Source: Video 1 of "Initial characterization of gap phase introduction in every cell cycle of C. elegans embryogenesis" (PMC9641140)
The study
The authors build fluorescent cell-cycle reporters (Worm-FUCCI) for C. elegans, film embryos by confocal microscopy and ask when the gap phases G1 and G2 appear in each cell's cycle.

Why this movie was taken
It follows both reporters together in one living embryo late in embryogenesis. Red is mCherry fused to a CDT-1 fragment, designed to be destroyed in S phase and so to mark G1/G0 and G2. Green is GFP fused to a CYB-1 fragment with a nuclear localization signal, designed to be destroyed from late M through G1 and so to mark S and G2. Both are driven by the his-72 promoter. The embryo is thought not to have had the pat-3 RNAi, used elsewhere to block muscle function, but this is not certain. Single panel, 70 frames; no clock is visible in the frames supplied, and whether each frame is one plane or a projection is not stated. Scale bar 25 µm.

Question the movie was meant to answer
Which nuclei carry each reporter in the late embryo, and how do the signals and the embryo change over time?

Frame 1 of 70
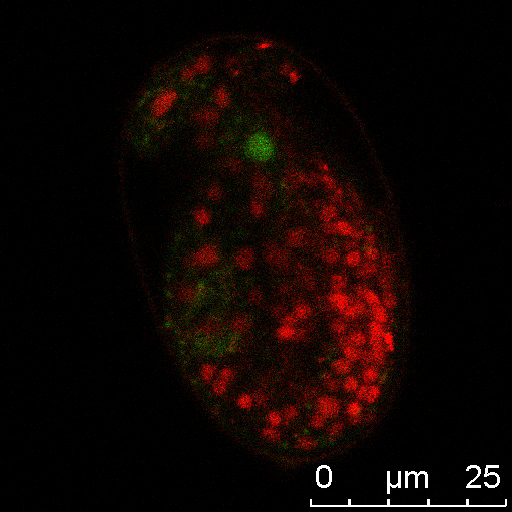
This is a late *C. elegans* embryo inside its eggshell, at a stage when most cells have finished dividing and are differentiating. Early blastomeres alternate S phase and mitosis with little or no gap; later, lineages acquire gaps and eventually leave the cycle. The two reporters read out protein destruction. In other work, replication-coupled CRL4–Cdt2 ubiquitination removes CDT-1 in S phase, and APC/C removes cyclin B from late mitosis through G1. Accumulated CDT-1 fragment alone therefore marks G1/G0, CYB-1 fragment alone S phase, and both together G2. The movie asks which cells still cycle as the body takes shape.

Most labelled nuclei already carry CDT-1 alone, as expected for cells resting in G1/G0. The strongest are small nuclei, about 2 µm across, packed along one flank, probably neurons of the head and nerve cord. One much larger nucleus, about 4 µm, holds CYB-1 with little CDT-1, suggesting S phase or a G2 in which CDT-1 has not reaccumulated; its identity is uncertain. The faint, diffuse CYB-1-channel signal elsewhere is not clearly nuclear and may include gut autofluorescence. Empty spaces between body and shell suggest that the embryo has begun to bend and elongate, though one frame cannot fix its stage.

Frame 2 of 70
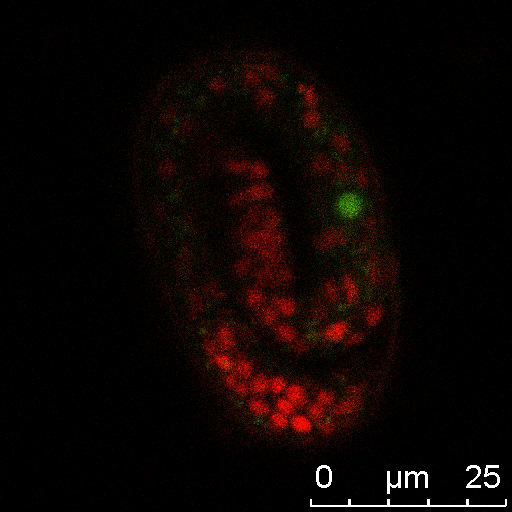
The embryo is already folded into a long, bent worm. This view shows lengths of body lying side by side, separated by dark clefts, with a central row of CDT-1 nuclei turning sharply into the limb beside it. That fits at least the twofold stage, firming up the earlier guess about elongation. In other work, body-wall muscle starts twitching and then rolling the embryo inside its shell around this time. Probably such movement, or a change of focal plane, explains why nearly every nucleus has been rearranged in one step; growth alone seems an unlikely cause.

The cell-cycle pattern persists despite the rearrangement. Crowded small nuclei, now at one end of the shell and perhaps in the head, still carry CDT-1 alone, as expected of G1/G0 cells. Again just one large nucleus stands out with CYB-1, now in a side limb. It may be the same cell carried along or a similar one, such as a primordial germ cell, known to arrest in G2. Its cycle phase cannot be followed across this jump.

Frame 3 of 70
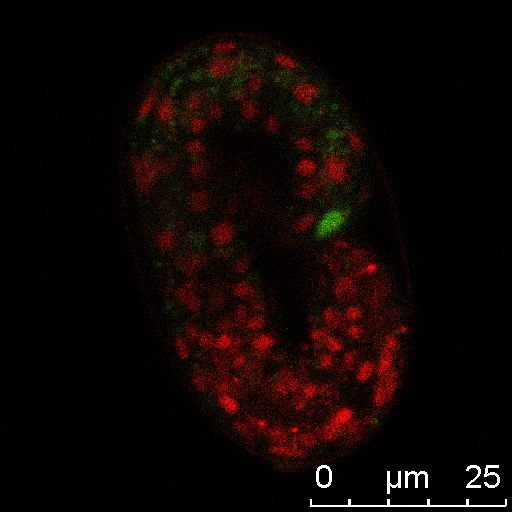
The embryo has apparently rolled again inside its shell. The central row of CDT-1 nuclei is gone, and the body now curves around an empty central cleft. Early muscle contractions are the likely cause, although a focal shift could add to this. More nuclei are in view, but with the plane changed this is no evidence of new divisions or rising CDT-1.

The new view suggests a body axis. Dense small CDT-1 nuclei fill the lower bend and the limb beside it, probably the head and its neurons. The opposite arch has sparser nuclei along its edges, with grainy CYB-1-channel signal between them. That arrangement strengthens the earlier suggestion of gut granule autofluorescence over true reporter.

One nucleus still stands out with CYB-1 and little CDT-1, in the same side limb, so it is plausibly the same cell. It now looks oval, about 4–5 µm long, perhaps squeezed by bending, tilted, or smeared by movement during scanning. Nothing shows it entering mitosis, and S phase and G2 remain unresolved.

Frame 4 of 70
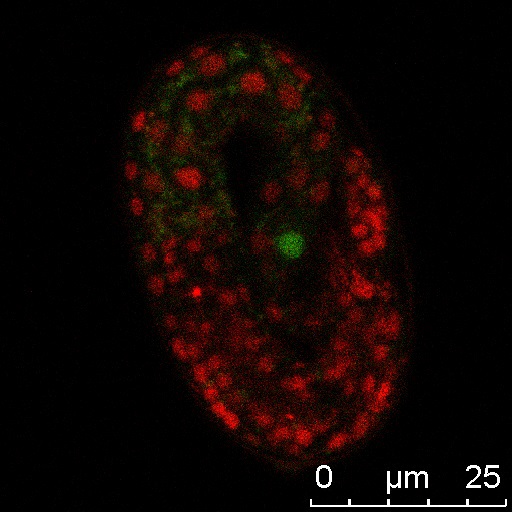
The embryo's body has shifted once more. The cleft at the inner bend is now shorter and narrower, and a dense strip of small CDT-1 nuclei fills one flank where few lay before. Such wholesale shuffling again fits muscle-driven rolling, perhaps with a change of focal depth, and not new divisions.

The arch now exposes several larger CDT-1 nuclei, about 3 µm across, set among the grainy CYB-1-channel signal. They are probably intestinal nuclei among autofluorescent gut granules. If so, the gut cells are resting in G1/G0, as the small, probably neuronal, nuclei appear to be.

The lone CYB-1 nucleus, if it is the same cell, has moved inward and is round again, nearly 4 µm across. Its oval outline was therefore probably tilt, squeezing or motion smear, not a step toward mitosis. Its dimmer signal could simply reflect depth, so this is not evidence of CYB-1 destruction, and CDT-1 remains low there.

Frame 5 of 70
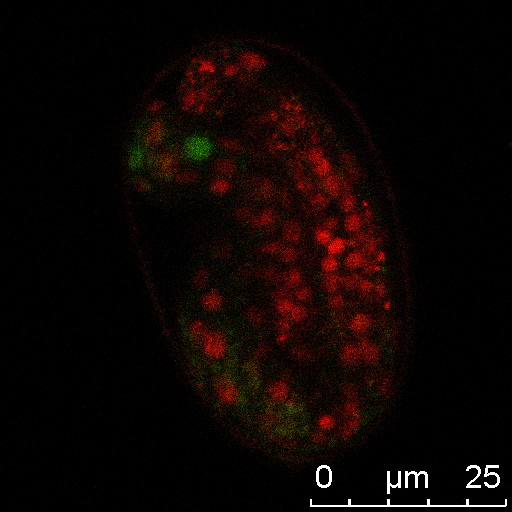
The embryo has turned again within its shell, enough to redistribute the body regions. The grainy, probably intestinal stretch with its larger CDT-1 nuclei now lies at the end where small nuclei were crowded, while a dense field of small CDT-1 nuclei, perhaps head neurons, lines one long flank. A wide gap has opened between the opposite side of the body and the shell. Muscle-driven rolling through the imaging plane fits best; CDT-1 nuclei still predominate, with no sign of renewed cycling.

CYB-1 now marks a round nucleus, about 3.5 µm across, and a dimmer, smaller patch about 8 µm away at the body's edge, possibly a second nucleus cut off-centre. The "lone" cell may therefore have had a partner outside earlier planes. A pair would suit the primordial germ cells Z2 and Z3, which normally lie beside the gut, but their identity is unproven. The main nucleus's low CDT-1 is not the double signal expected of G2.

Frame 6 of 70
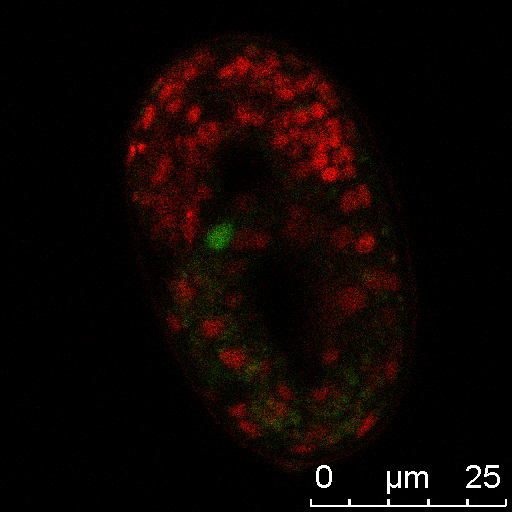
The embryo has rolled again and now lies as a loop around two dark central gaps, with its body regions redistributed. Small CDT-1 nuclei crowd one end and shoulder of the shell, while the opposite bend holds the sparser, larger CDT-1 nuclei among grainy signal that earlier notes took for gut. Near its outer edge, several CDT-1 nuclei look elongated along the curve, perhaps epidermal or body-wall muscle nuclei seen side-on. They too read as G1/G0, so the quiescent state seems to span several tissues.

The bright CYB-1 nucleus, if it is the same cell, now lies on the inner edge of a limb where the probable gut stretch begins. That position is compatible with a germ cell precursor but does not identify it. It is slightly oval, about 3 by 4 µm, still intact and low in CDT-1. The possible second CYB-1 nucleus is not visible, more likely out of plane than stripped of reporter, so the pair remains unconfirmed.

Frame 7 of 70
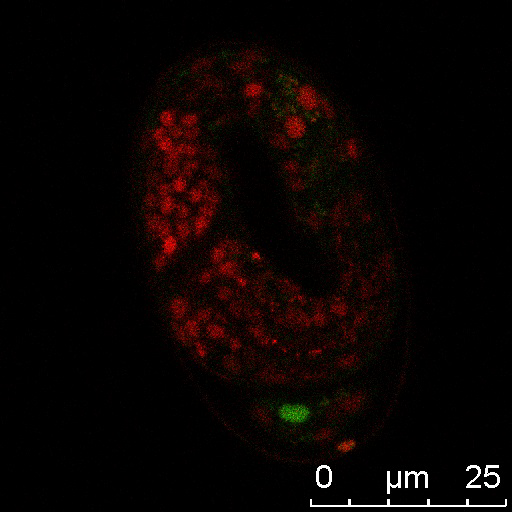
The embryo has rolled again, bringing a slimmer stretch of body, perhaps toward the tail, into view between a thicker limb and the shell. Small CDT-1 nuclei pack a blunt lobe on one flank, plausibly part of the head, so those cells still read as G1/G0. Across the central gap, round CDT-1 nuclei about 3 µm wide again lie beside grainy signal, supporting the gut reading.

The bright CYB-1 nucleus, if the same cell, now lies in the slim limb. It is about 4 by 2.5 µm, lengthened along the body, which suits squeezing or motion smear better than mitosis.

About 8 µm away, a small body roughly 2 µm long carries signal in both channels. It sits against the shell, apart from the worm's tissue, so it is probably a polar body remnant or other trapped debris and not a G2 nucleus. In other work, the first polar body stays in the matrix under the eggshell at the anterior end (PMC5603424). It lies far from frame 5's possible second CYB-1 nucleus, so it says nothing against a Z2/Z3 pair.

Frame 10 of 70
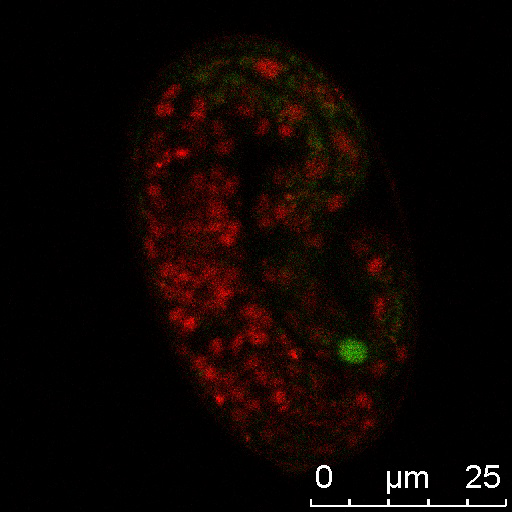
The embryo seems to move in bursts. It first rolls into a loop around two central gaps and nearly holds that posture for one frame, with the bright CYB-1 nucleus shifting only about 3 µm. It then turns sharply, bringing that nucleus, if the same one, roughly 17 µm to the opposite limb. The shell stays put, so this pause and jump fits intermittent muscle contraction better than steady focal drift. Horizontally smeared CDT-1 nuclei in the thick flank suggest the body moved even during the scan.

The CYB-1 nucleus is nearly round again, about 3.5–4 µm across, so its narrow shape was probably temporary squeezing, tilt or smear. It stays intact and low in CDT-1, and repeatedly lies near the grainy, probably intestinal signal, compatible with a germ cell precursor but no proof of one. No nucleus carries both reporters convincingly, so nothing here reads as G2. Elsewhere the CDT-1-only, G1/G0-like pattern persists.

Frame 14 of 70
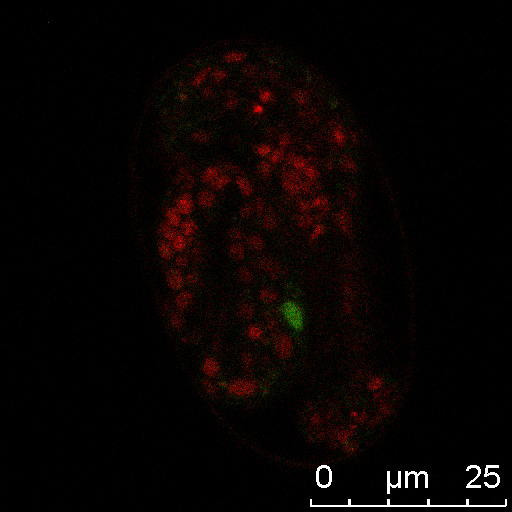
The embryo keeps rolling inside its fixed shell, now without a clear pause, as muscle-driven movement would produce. The body ends folded into a hairpin, with one limb edged by closely packed small CDT-1 nuclei, perhaps nerve cord or head neurons, still G1/G0-like.

Midway through this interval, two CYB-1 nuclei with little CDT-1 appear together near one end of the shell, about 5–6 µm apart. This supports the Z2/Z3 pairing first suggested in frame 5: primordial germ cells are sisters that do not divide again in the embryo (PMC9536838) and are known to arrest in G2. Low CDT-1 remains at odds with the designed G2 signal, perhaps because germ cells handle this reporter differently. One nucleus scanned twice during fast movement is a less likely alternative. In the same view, frame 7's small double-signal body is still at its old place on the shell although the worm has turned, as expected of a polar body remnant or debris.

Only one CYB-1 nucleus is then visible, about 4 by 2.3 µm and still intact. Its partner has probably left the plane, and neither division nor CYB-1 destruction is evident.

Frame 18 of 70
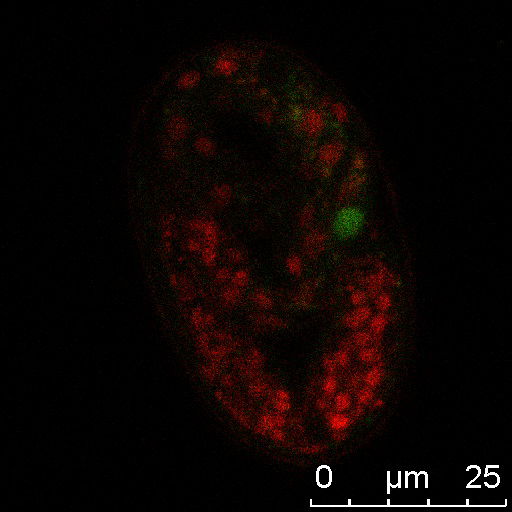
The embryo keeps rolling vigorously, and its CYB-1 cell appears to be carried along by the body rather than migrating. If the same nucleus is seen each time, it moves roughly 10–25 µm between successive frames, ending on the opposite flank after the largest swings, while whole stretches of body rearrange inside an unchanged shell. Muscle contraction fits this better than cell crawling.

That nucleus repeatedly lies beside or at the end of the grainy, probably intestinal stretch with its larger CDT-1 nuclei. A fixed place near the gut would suit a germ cell precursor, but only one CYB-1 nucleus is clear at a time, so the views could alternate between sisters and the Z2/Z3 pairing gains no direct support.

The nucleus goes from narrow to round, about 4 µm across, without dividing, again pointing to squeezing, tilt or smear. Its final dimming more likely reflects depth than CYB-1 destruction. Small CDT-1 nuclei now crowd both limbs at one end, still G1/G0-like.

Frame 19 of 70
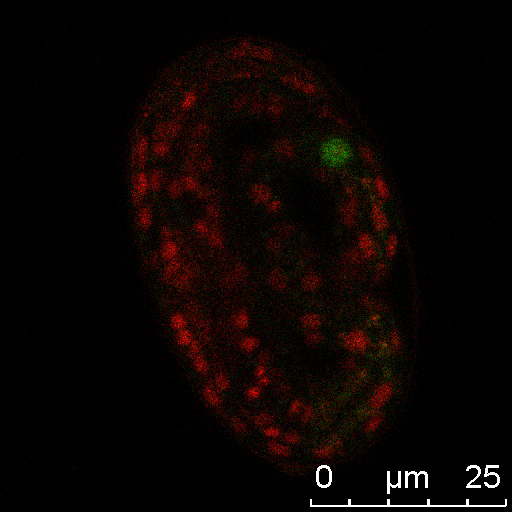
The embryo has rolled again, and the plane now cuts a different part of its folded body. The crowded small CDT-1 nuclei that filled both limbs at one end have given way to sparser nuclei around a dark interior. So many cells could hardly lose CDT-1 together in one frame, so they have more likely left the plane than entered S phase. Along one flank, CDT-1 nuclei form a single file about 2 µm apart, perhaps nerve cord, epidermis or body-wall muscle seen at the body's edge, and still G1/G0-like.

The CYB-1 nucleus, if the same one, has been carried about 9 µm and stays round, nearly 4 µm across, so this roll did not visibly deform it. Faint CDT-1-channel speckle at its centre is too weak to call G2. The clearest grainy, probably intestinal signal now lies about 20 µm away, with only a fainter trace nearer the nucleus, so this view gives little support to the gut-side position expected of a germ cell precursor.

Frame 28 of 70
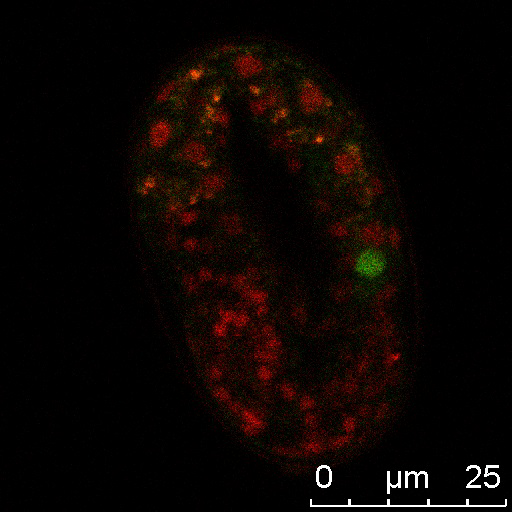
The embryo keeps rolling, then briefly settles with its probable gut arched round one end of the shell. Between the last two frames the CYB-1 nucleus moves only about 3 µm, so movement is again intermittent. Midway, CDT-1 dims across the whole embryo as its outline shrinks, then recovers. That fits a temporary focal change, so focus contributes to some of the rearrangements, and not a wave of S phase.

The arch gives the clearest gut view yet: round CDT-1 nuclei about 3 µm wide, probably intestinal and G1/G0-like, amid granules outside the nuclei. Over this interval the granules gain signal in the CDT-1 channel as well as the CYB-1 channel; the brightest roughly double there while CDT-1 nuclei do not brighten. In other work, gut granules carry autofluorescent contents and keep a constant number and size late in embryogenesis (PMC13617980), so they are probably filling with fluorescent material and not multiplying. Signal in both channels here is therefore not a G2 mark.

The CYB-1 nucleus now lies where this stretch gives way to smaller nuclei, restoring the gut-side placement frame 19 weakened. Round, about 3.8 µm wide and low in CDT-1, it shows no division. A non-dividing germ cell precursor remains plausible, but no sister is visible.

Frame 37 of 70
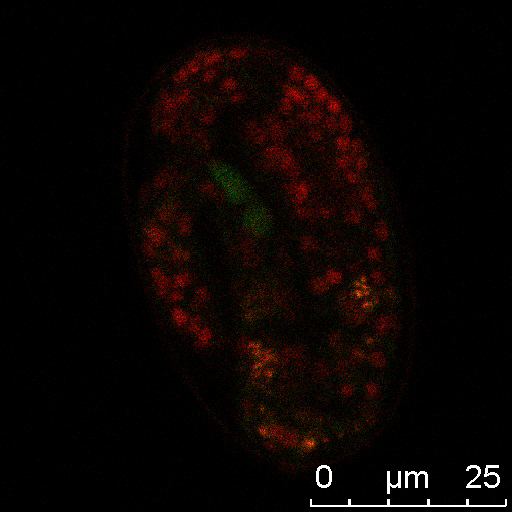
The embryo's repeated rolling now brings its CYB-1 cells into view as a pair. With the probable gut in the plane, two nuclei carrying CYB-1 and little CDT-1 lie about 9 µm apart, on either side of its granular end. They sit on the same scan lines, so they cannot be one nucleus scanned twice, and the earlier single views probably showed either of two cells. Both were present before they came close, so this is not a fresh division.

CYB-1 is also losing its compact nuclear form. Just after the paired view its signal becomes a smooth patch about 8 by 4 µm, more than twice the area of the earlier nuclei. The interval ends with one rounded body and one drawn out to 6–7 by 3 µm, about 6 µm between centres. Mean brightness falls to less than half its level at frame 30 while CDT-1 nuclei elsewhere hold steady. A general focal change is therefore a poor explanation; squeezing or overlap may add to the shape, but the reporter is probably leaking into the cytoplasm, being lost, or both.

Non-dividing sisters beside the gut strengthen the Z2/Z3 reading without proving it. Probable intestinal nuclei amid granules, and the small nuclei crowding the flanks, remain CDT-1-positive and G1/G0-like.

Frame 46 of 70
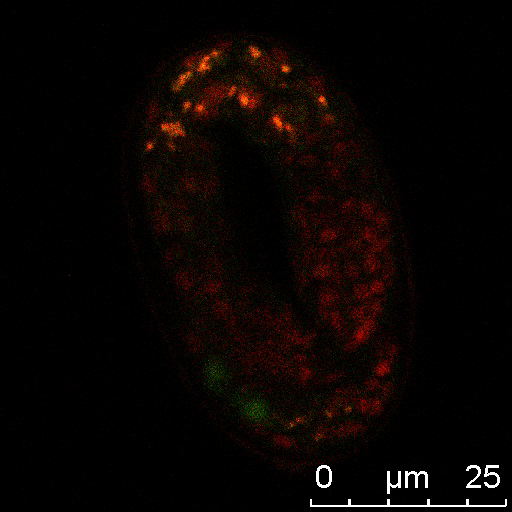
The CYB-1 fragment spreads well beyond its nuclei and then gathers back into two compact ones. It first forms a rounded patch about 5.7 by 4.8 µm, then smooth, wedge- or streak-shaped areas 9–11 µm long and about 3.5 µm wide, two to three times the area of the earlier nuclei. Their edges can be crisp beside sharply focused granules, so blur or smear is a poor explanation, though two neighbours may overlap. Two separate patches about 5 µm long follow, and the interval ends with two round nuclei about 3 µm across and 7 µm apart, carried about 17 µm together in the last step.

The fragment has probably filled the cell bodies for several frames, as if its nuclear localization signal briefly failed to retain it. Reduced import or an opened nuclear envelope would each do this. Mitosis would also open the envelope, but only two nuclei re-form, so no division is shown. If these are Z2 and Z3, other work describes a non-mitotic remodelling in which they shed lobes into the gut (PMC9536838); any link to this spread is a guess. CDT-1 stays low in both.

The pair stays beside granules and once sits with granular gut on both sides, as suits a gonad primordium partway along the gut. Granules wrap round CDT-1 nuclei over 3 µm wide, probably resting intestinal cells. They brighten over the interval while other CDT-1 nuclei hold their level, so depth or bleaching cannot explain it; autofluorescent material is probably accumulating.

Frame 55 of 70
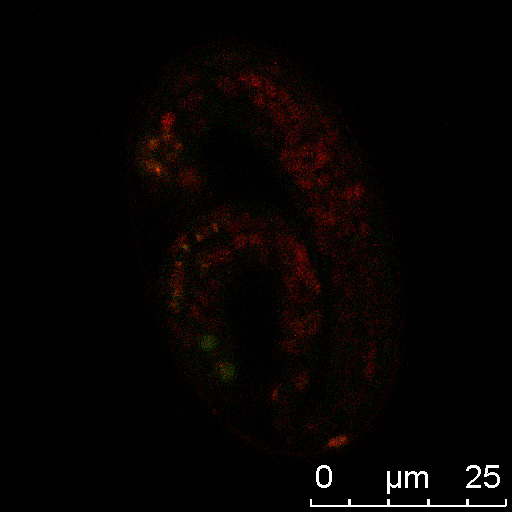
The two CYB-1 cells stay neighbours throughout the embryo's rolling, and late in this interval a CDT-1 signal begins to show in their nuclei. The nuclei are compact again, about 3 µm across and 5–7 µm apart, then about 2.5 µm across and 4.5 µm apart in a tightly curled, slender limb. Tilt, bending or an off-centre cut could add to that last change, and nothing shows division.

Earlier, the weak CDT-1-channel signal in CYB-1 nuclei rose and fell with CYB-1 itself, at about a third of its strength, as bleed-through would. By the last two frames it nearly matches CYB-1 and has a nuclear outline in both cells, which one overlapping granule could not explain. CDT-1 is still weak against other nuclei. Both reporters together are the designed G2 pattern, which would suit arrested Z2/Z3, although local autofluorescence is not excluded.

Granules lie beside the pair in one posture and at both ends of it in another, again placing it partway along the gut. Early on, CDT-1 dims embryo-wide as the outline shrinks and specks outside the shell come into view, so the focus shifted and no wave of S phase is shown. Gut granules remain bright until most leave the plane in the last frame. Crowded small nuclei remain G1/G0-like.

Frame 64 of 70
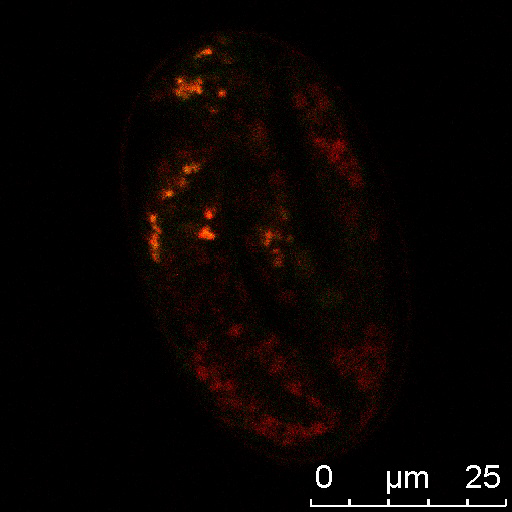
The pair's reporter balance keeps shifting while the embryo rolls and re-coils. CYB-1 in the two nuclei fades steadily and is barely above background by the end, while a nucleus-shaped CDT-1-channel signal persists and becomes as strong as or stronger than CYB-1's. Other CDT-1 nuclei do not fade in parallel, so a general focal change is an unlikely cause. Bleaching of GFP, falling synthesis, dilution or resumed APC/C-driven destruction could each lower CYB-1. The pair therefore passes through a double signal, G2 by design, but loss of CYB-1 could equally be read as a move toward a CDT-1-only state; no mitosis separates the two.

The cells are carried together, once about 25 µm within a frame. Their nuclei stay roughly 5–7 µm apart whenever both are visible and drop from the plane at least once. The pair lies over 10 µm from the nearest clear granules in one posture but close to granular gut in several others. A gut-side position, and Z2/Z3, stay plausible but unproven. The embryo ends with about three lengths of body side by side, compatible with near-threefold elongation.

Gut granules are again bright in both channels as a long stretch enters the plane. They lie outside nuclei, as autofluorescent granules would, and do not mark G2. Small CDT-1 nuclei along the flanks remain G1/G0-like.

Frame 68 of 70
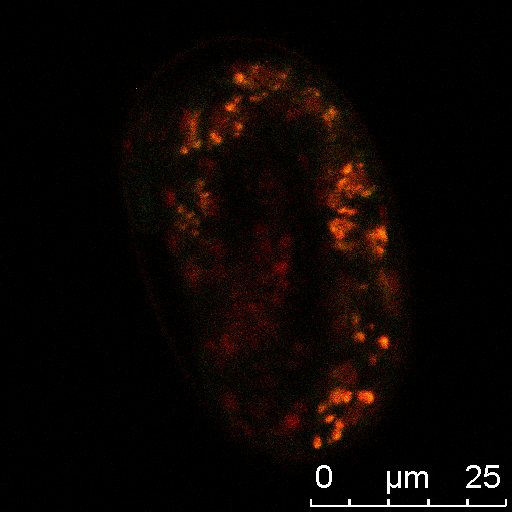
The embryo is still rolling, and it finishes with granules tracing a nearly continuous curve along one flank and round one end of the shell. If these mark one intestine, the curve runs about 70 µm, longer than the roughly 55 µm shell, as expected of a gut folded inside a greatly elongated worm. Dim CDT-1 nuclei about 3 µm wide sit between some granules, still suggesting G1/G0-like intestinal cells. A crowded CDT-1 field fills that same end one frame earlier, so rolling, not CDT-1 destruction, probably removed it. The earlier embryo-wide dimming with a shrunken outline again fits a focal shift.

The CYB-1 pair can no longer be followed with confidence. Only faint patches with signal in both channels appear midway, and the end shows a diffuse haze at the opposite flank with no clear nucleus. Depth, bleaching or real reporter loss could each contribute, so this is not evidence that the probable germ cell precursors left arrest or divided. Their lineage identity, and whether their recent double signal marks G2, remain unresolved.

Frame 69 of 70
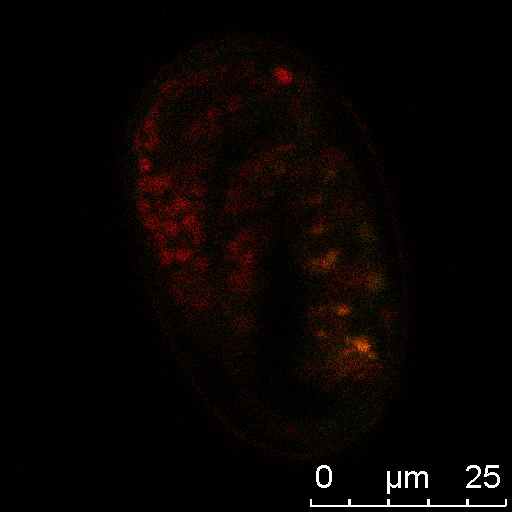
The embryo has rolled again, carrying most of its gut out of the imaging plane and bringing a CDT-1-rich stretch of body into it. Granules no longer trace the curve round the end of the shell. Only a sparse, dimmer set remains along one flank, while small CDT-1 nuclei about 2 µm across crowd the opposite flank, perhaps head neurons or nerve cord. Their return in a single frame supports the view that rolling, not CDT-1 destruction, hid such nuclei before. An inner limb now bends round a narrow central cleft, so the worm remains tightly folded, and its small cells still read as G1/G0-like.

No bright CYB-1 nucleus reappears. Two faint patches beside the remaining granules lie about 6 µm apart, matching the earlier pair's spacing, and carry weak signal in both channels. The pair last looked like that, so they may be the same cells, but granules out of focus would look similar. The probable germ cell precursors' state therefore remains unknown.

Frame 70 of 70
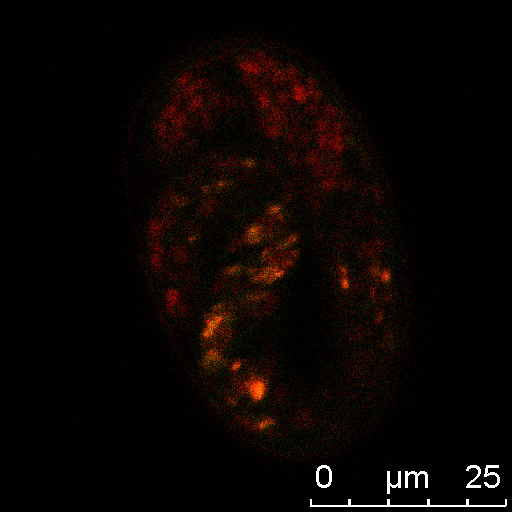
The embryo has rolled once more, bringing a long stretch of gut back into the plane. Granules with signal in both channels wind about 35 µm down an inner limb and round toward one end of the shell, with a few more across the central cleft, as expected if the folded gut is cut twice. In places they partly enclose a dim CDT-1 area about 3 µm wide, probably an intestinal nucleus. The brightest body, 2–3 µm across, also carries both signals and is more likely a granule or cluster than a G2 nucleus. Small CDT-1 nuclei now crowd the opposite end, still G1/G0-like.

No clear CYB-1 nucleus appears even with this much gut in view. After the pair's steady fading, bleaching or reporter loss is somewhat more plausible, but the pair could still lie outside the plane. The movie thus ends with a moving, unhatched embryo whose labelled cells mostly carry CDT-1 alone. The earlier CYB-1 pair showed no completed division while visible, and faded as a CDT-1 signal appeared in its nuclei; its Z2/Z3 identity and final state remain unproven.

